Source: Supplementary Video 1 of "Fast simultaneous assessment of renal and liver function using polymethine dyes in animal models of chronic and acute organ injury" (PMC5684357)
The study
The authors test two injectable polymethine dyes with different spectra, DY-780 for liver function and DY-654 for kidney function, in healthy rodents and in rodents with sepsis, ischemia-reperfusion injury or glycerol-induced acute kidney injury. They measure the dyes in body fluids and image them in living organs.

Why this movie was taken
It is the uninjured control for the kidney imaging; a companion movie shows a kidney 24 h after glycerol injection. The exposed kidney of a living, anaesthetised control mouse is filmed by confocal intravital microscopy in a single view. Blue is NAD(P)H autofluorescence, used to show the tissue, including the kidney tubules. Red is DY-654, injected into the tail vein during filming; the exact moment of injection is not stated. Frames are 10 s apart (6 per minute), and the printed clock runs from 0 to 1690 s (about 28 min). Scale bar 100 µm.

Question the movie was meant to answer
Where in the kidney tissue does the injected dye appear, when, and how does its distribution change over time?

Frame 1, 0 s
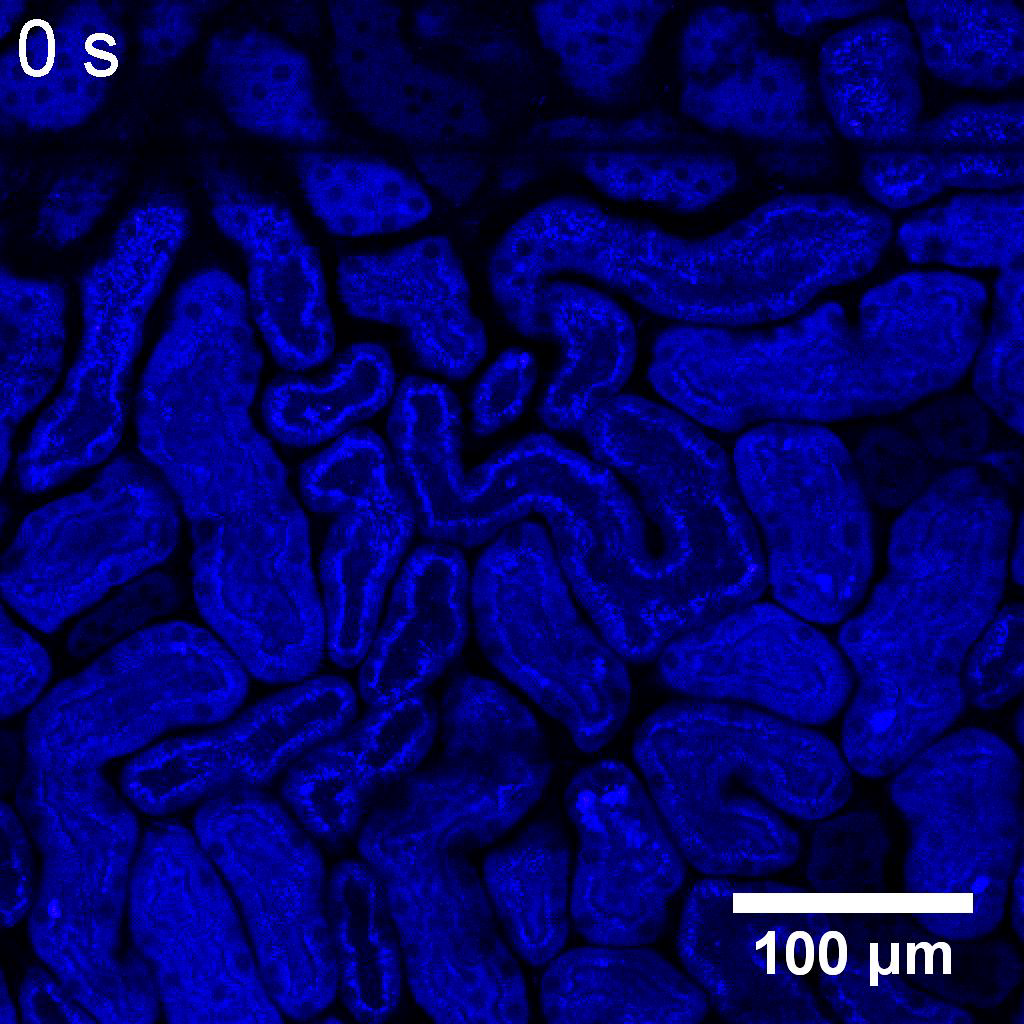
This is the superficial cortex of a living mouse kidney, packed with tubule segments cut at different angles. In a working nephron, the glomerulus filters plasma, and the tubule epithelium then reclaims and secretes solutes as the fluid flows on. Peritubular capillaries run between the tubules, taking back reabsorbed fluid and delivering substances for secretion. No glomerulus is evident here, so filtration would have to be inferred from dye arriving in tubule lumens. DY-654 injected into the tail vein should report this route: blood first, then whichever epithelium and lumen handle it.

At 0 s the kidney is in its baseline state, with no DY-654 detectable in vessels, cells or lumens. The epithelium shows itself through NAD(P)H, the mainly mitochondrial and cytosolic metabolic cofactor, which leaves nuclei as dark discs. Broad tubules with evenly bright walls and narrow, line-like lumens are probably proximal, rich in mitochondria and lined by brush border. Slimmer tubules carry a granular bright band along the luminal side of the cells around an open dark lumen; these are perhaps another segment, though autofluorescence alone cannot settle it. A few dim profiles may be distal or collecting segments. Capillaries and interstitium occupy the dark gaps. The tubule walls look continuous, as expected for an uninjured control.

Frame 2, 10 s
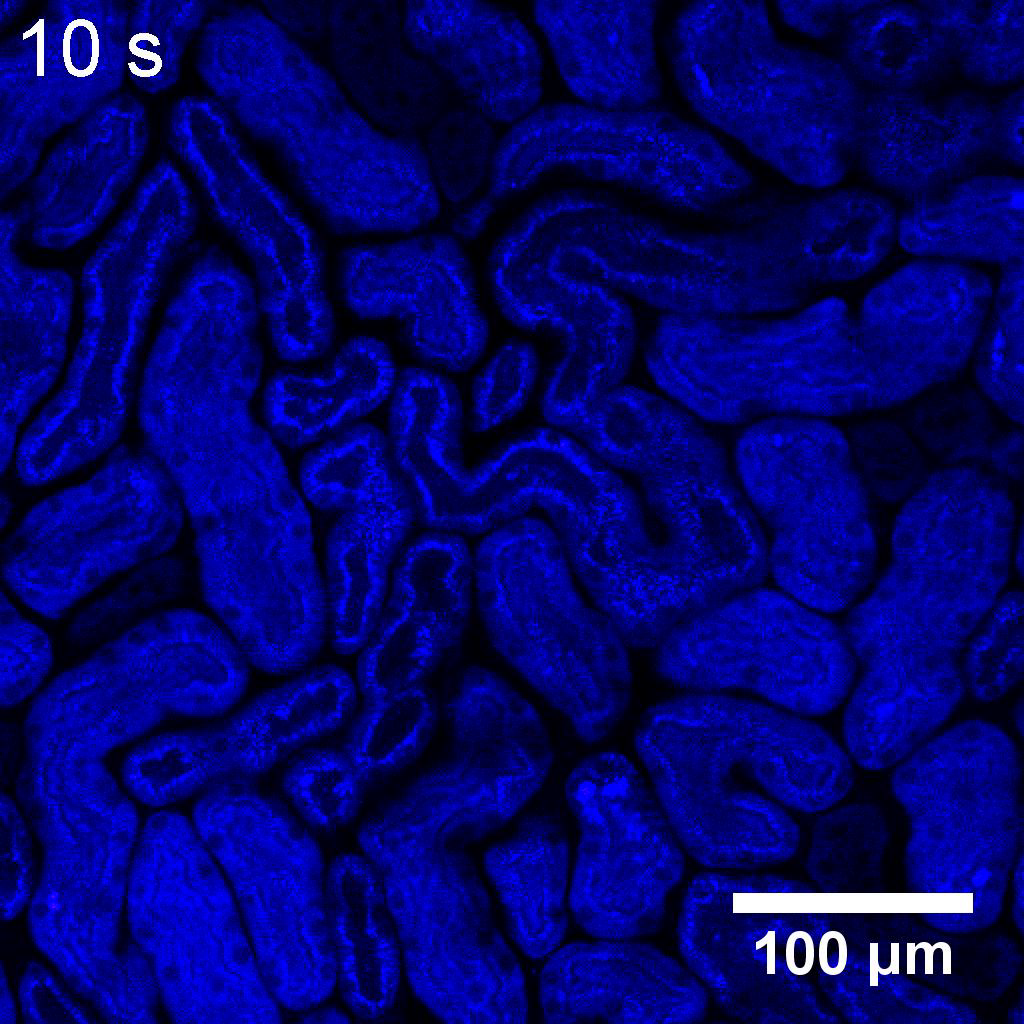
The kidney is still at baseline: DY-654 is not detectable in capillaries, epithelium or lumens, so neither delivery nor filtration of the dye can be read yet. The large rearrangement among the upper tubules is most likely the living organ shifting, probably with breathing or settling, so that the optical section cuts them at another depth. Tubules cannot remodel this way in 10 s, and their neighbours farther down keep nearly the same outlines.

The shift does reveal the cells' architecture. In the upper slim tubules, a granular sheet has become two bright bands flanking an open lumen, while the central hairpin tubule shows the reverse along its bend. The autofluorescent granules therefore form a continuous layer near the apical surface, perhaps mitochondria or endocytic-lysosomal organelles. Nearby, a profile studded with nuclei has given way to one with few, as expected when the section leaves the nuclear level of the epithelium. Lumens that seem to open here are not evidence of rising flow.

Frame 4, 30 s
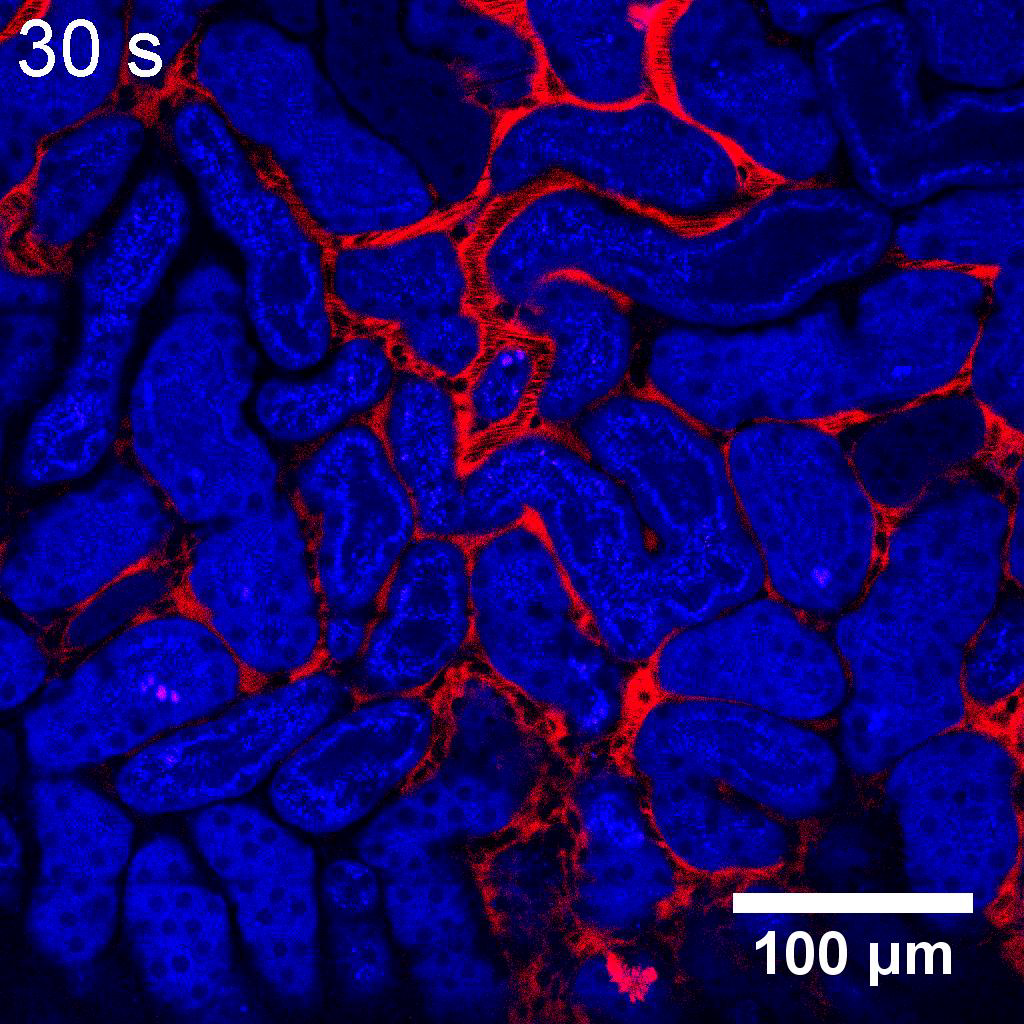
DY-654 has reached the kidney in the blood and is filling the peritubular capillaries. The first dyed plasma appeared at 20 s in a few gaps between central tubules, and within another 10 s it outlines most of the network. Dark streaks and specks in these channels are probably red cells, which exclude the dye and smear as they move during the scan, so the capillaries are perfused. Some dye may already be crossing their fenestrated walls into the interstitium, which cannot be resolved here.

These capillaries lie downstream of glomeruli, so filtration has probably begun, yet most visible lumens and tubule cells remain dye-free. The exceptions are small spots inside a few tubules and a star-shaped patch near the lower edge. They could be early dye or autofluorescent lysosomal material. The section has shifted again, exposing more nuclei and hiding lumens, so neither these spots nor the still-dark lower-left gaps can be read firmly.

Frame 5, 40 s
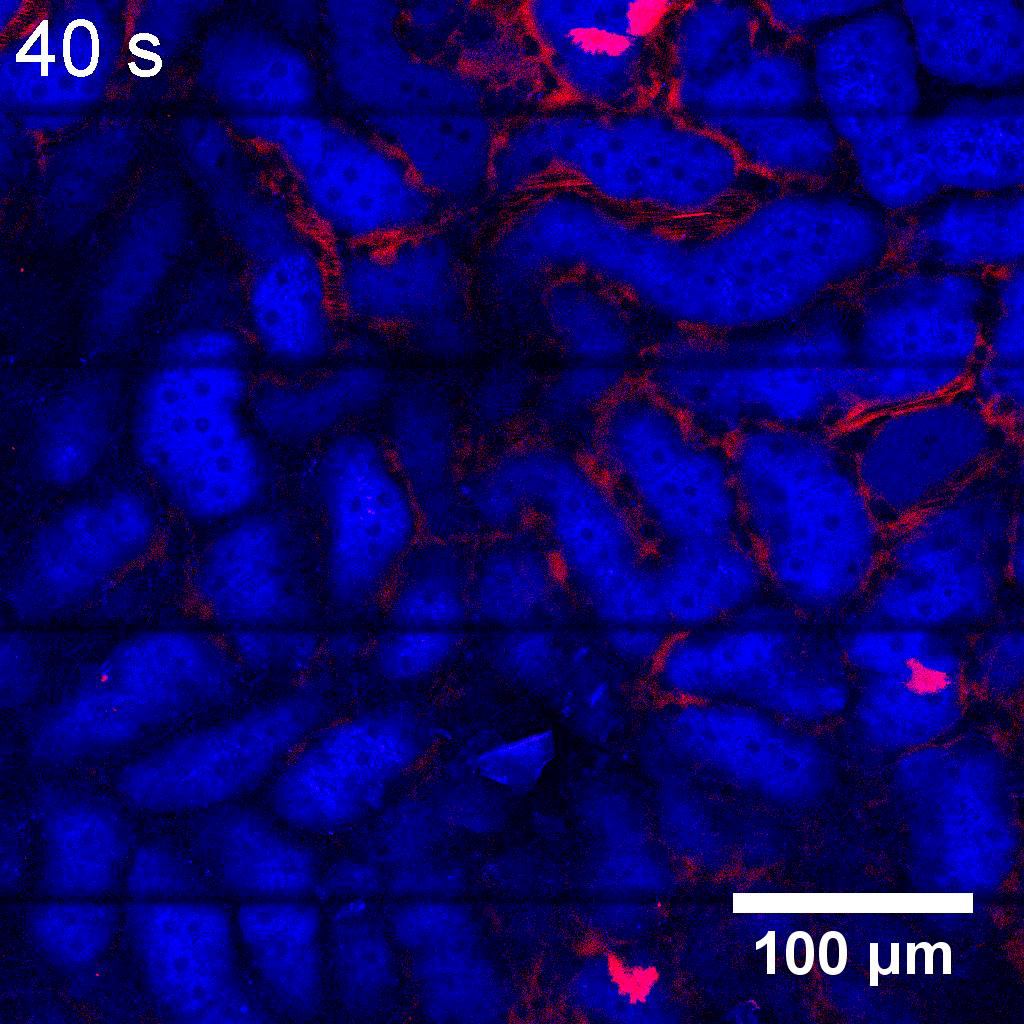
DY-654 is probably now entering the urinary space. Compact, intensely dyed patches lie inside a few tubule profiles: the star-shaped one near the lower edge has persisted, the one at the upper edge has grown, and another has appeared in a tubule at the right. Their ragged outlines and central position suggest narrow lumens, perhaps early proximal segments closest to their glomeruli. This weakens my lysosomal reading of the star-shaped patch. Filtration delivers small solutes within seconds of their arrival in plasma, and water reabsorption could then concentrate them, though these patches cannot be traced back to a glomerulus.

Capillaries still carry dyed, streaming blood, but look fainter. The first-pass bolus may be diluting through the circulation; however, the kidney has also moved, exposing nuclei, hiding lumens and dimming NAD(P)H in places, so plasma clearance cannot be measured here. Most epithelium still shows no clear dye uptake.

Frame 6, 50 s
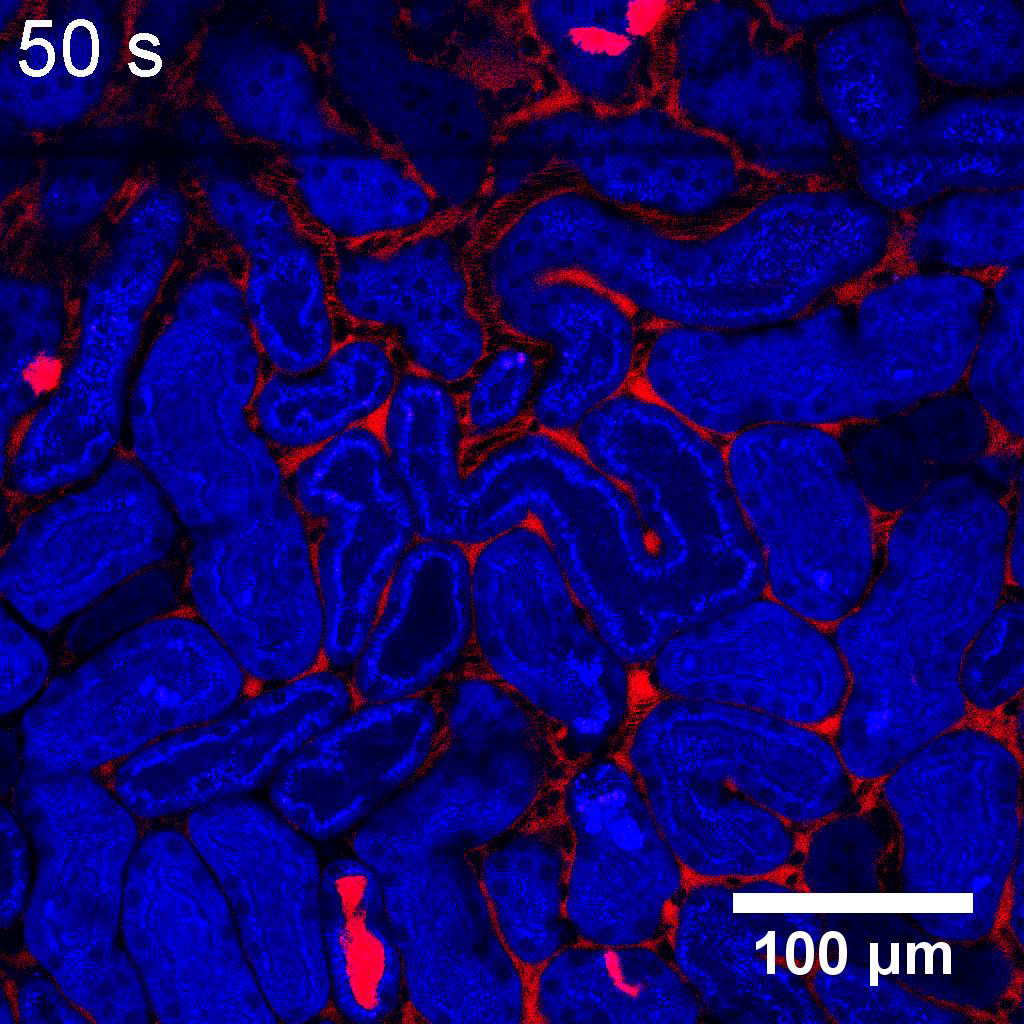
DY-654 is now in two compartments, the plasma-interstitial network around nearly every tubule and the lumens of a few tubules. The lower tubules are back at the luminal level, which makes the second compartment clearer: a long, intensely dyed column lies within one tubule wall, other filled profiles appear at the left and bottom edges, and the upper patches persist. This strengthens the reading of filtered dye in early segments, although the new columns may only have come into view. The right-hand patch probably left the section rather than emptying.

The open lumens with granular apical bands remain dark, as do the line-like lumens of the broad tubules, so the filtered dye has probably not reached them. Their epithelium shows no clear uptake.

Some peritubular spaces still contain streaming blood, while smoothly filled corners between tubules may be interstitium receiving dye through fenestrated capillaries. The network is brighter than at 40 s, so the faintness then was mostly focus. Its dyed spaces are still roughly a quarter dimmer than at 30 s, so the first-pass bolus has probably also begun to dilute, although the depth is not quite the same.

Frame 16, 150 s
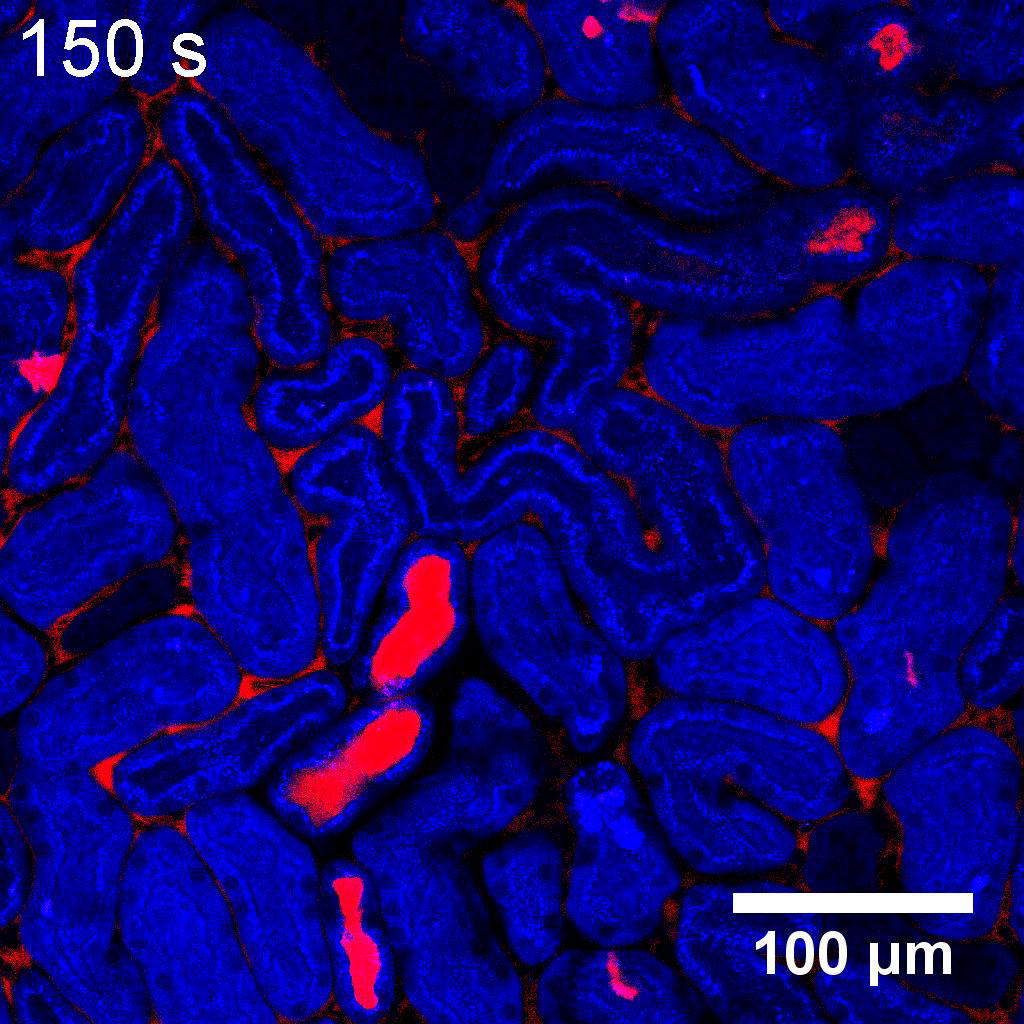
Fresh, dye-poor blood is probably entering this patch, and tubular fluid starts to move with it. Peritubular DY-654 lost only about 15% between 70 and 100 s and then held level to 140 s, with dark gaps in the capillaries that largely repeated between frames, so blood was probably moving slowly here. By 150 s the dye has dropped to a third or a half of that level between the lower-central tubules, where it first arrived at 20 s. A local plateau followed by so abrupt a loss does not look like clearance from the whole circulation.

In the same area, two adjoining slim profiles with granular apical bands, still dark at 140 s, hold intense dye in their open lumens. Abrupt filling, with no clear dye in the walls, fits urinary fluid arriving from upstream rather than uptake. It is denser than the plasma around it, so it may be filtrate that lost water while standing upstream. Similar lumens, including the hairpin tubule's, remain dark.

The segment is uncertain. In mice, strongly autofluorescent tubules have been assigned to proximal S2 and weaker ones to S1 [PMC12128961]. In this study's dye-polymer recording, similar granular tubules held dye at about plasma level within a minute, before the bright broad ones were densely filled. These slim profiles may therefore be early proximal, though a distal segment is not excluded. The ragged patches keep nearly fixed shapes, as stalled filtrate would.

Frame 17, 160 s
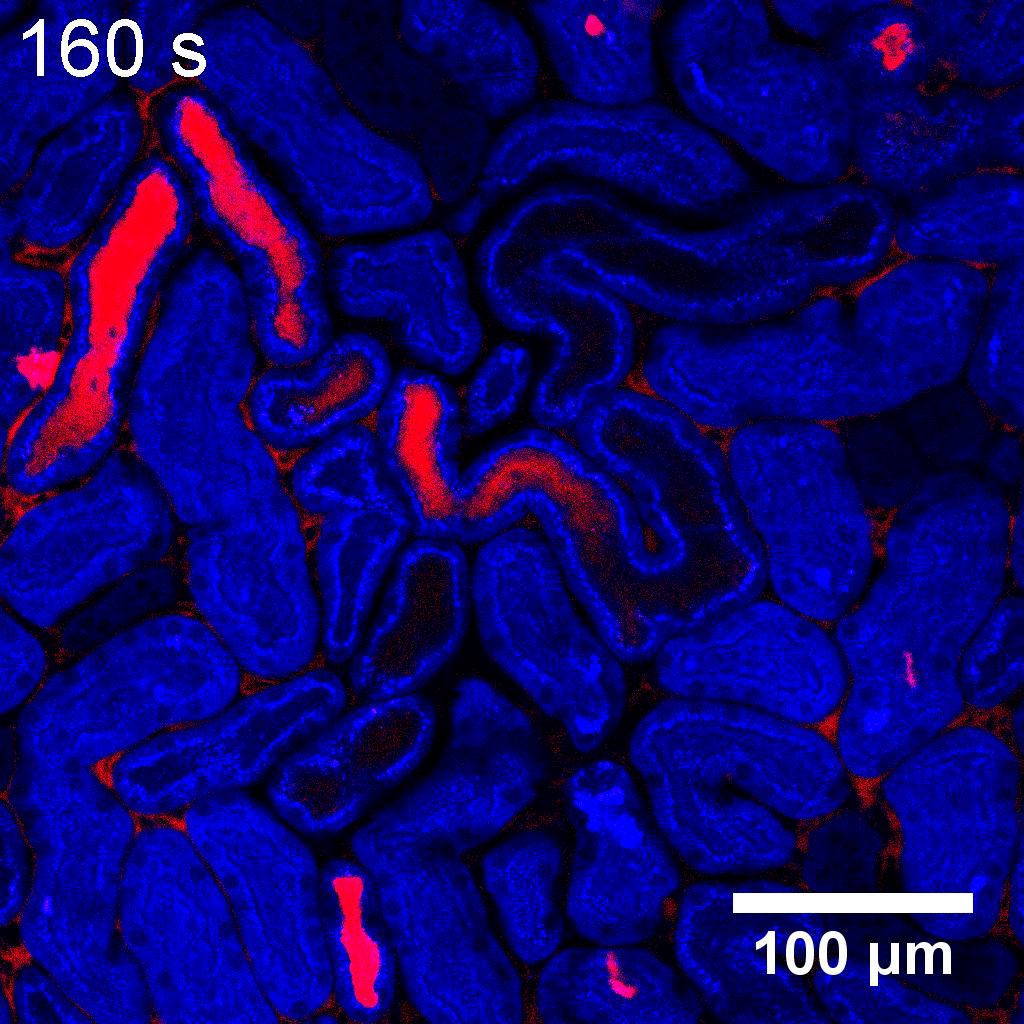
Urine flow is carrying DY-654 through the slim tubules as short, concentrated pulses, just as dye-poor blood clears the capillaries. Peritubular dye has fallen to about 40% of its 140 s level, now across most of the field and least at the lower left. The two adjoining profiles that filled at 150 s are almost cleared, although their open lumens and granular apical bands are still in section. Emptying within 10 s, with no clear dye in the walls, points to washout by flow rather than uptake. Meanwhile, dye has filled both long slim tubules at the upper left and part of the central hairpin tubule, all dark before.

The hairpin's dye fades along its bend. The sinuous tubule above it has lost the dyed patch at its far end and now has a nearly dark open lumen, so fluid is perhaps moving from there toward the hairpin, if they connect. The upper-left columns taper toward their lower ends, as at the front or tail of a pulse.

A return of blood flow that restores filtration would explain both changes, although something else, such as a pressure change, could drive them together. The other ragged patches mostly persist, so they remain apart from this fast flow.

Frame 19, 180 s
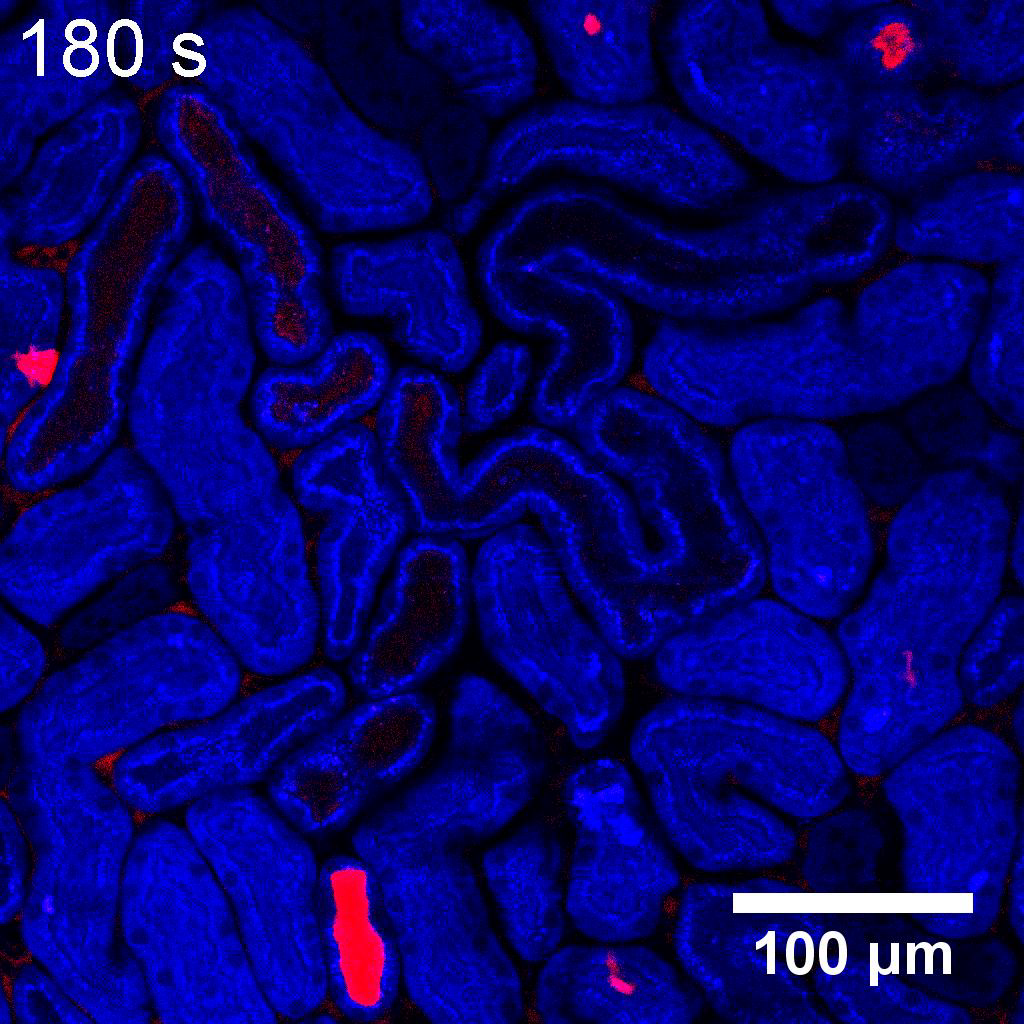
The slim tubules have flushed out their concentrated slug of DY-654, leaving only dilute dye behind. The left long tubule and the hairpin were almost clear by 170 s, while the adjoining upper tubule briefly kept more dye at its lower end, where the tail of the pulse may have been leaving. Their open lumens and granular apical bands remain in section and their walls show no clear dye, again favouring washout over uptake.

Peritubular dye has meanwhile fallen to about 15% of its 140 s level, halving roughly every 10 s. This parallel loss suggests that the slug was fluid held upstream while local blood flow was slow, and that dye-poor plasma then supplied the dilute filtrate behind it. Capillary and tubular flow are only seen to change together, so the order of cause is a guess.

By 180 s the retained column near the lower edge has become broader and smoother-sided. Fluid may be distending that lumen, but nearby outlines also shift, so a different optical level could explain it. My separation of these patches from the fast flow is therefore less secure here; most others persist.

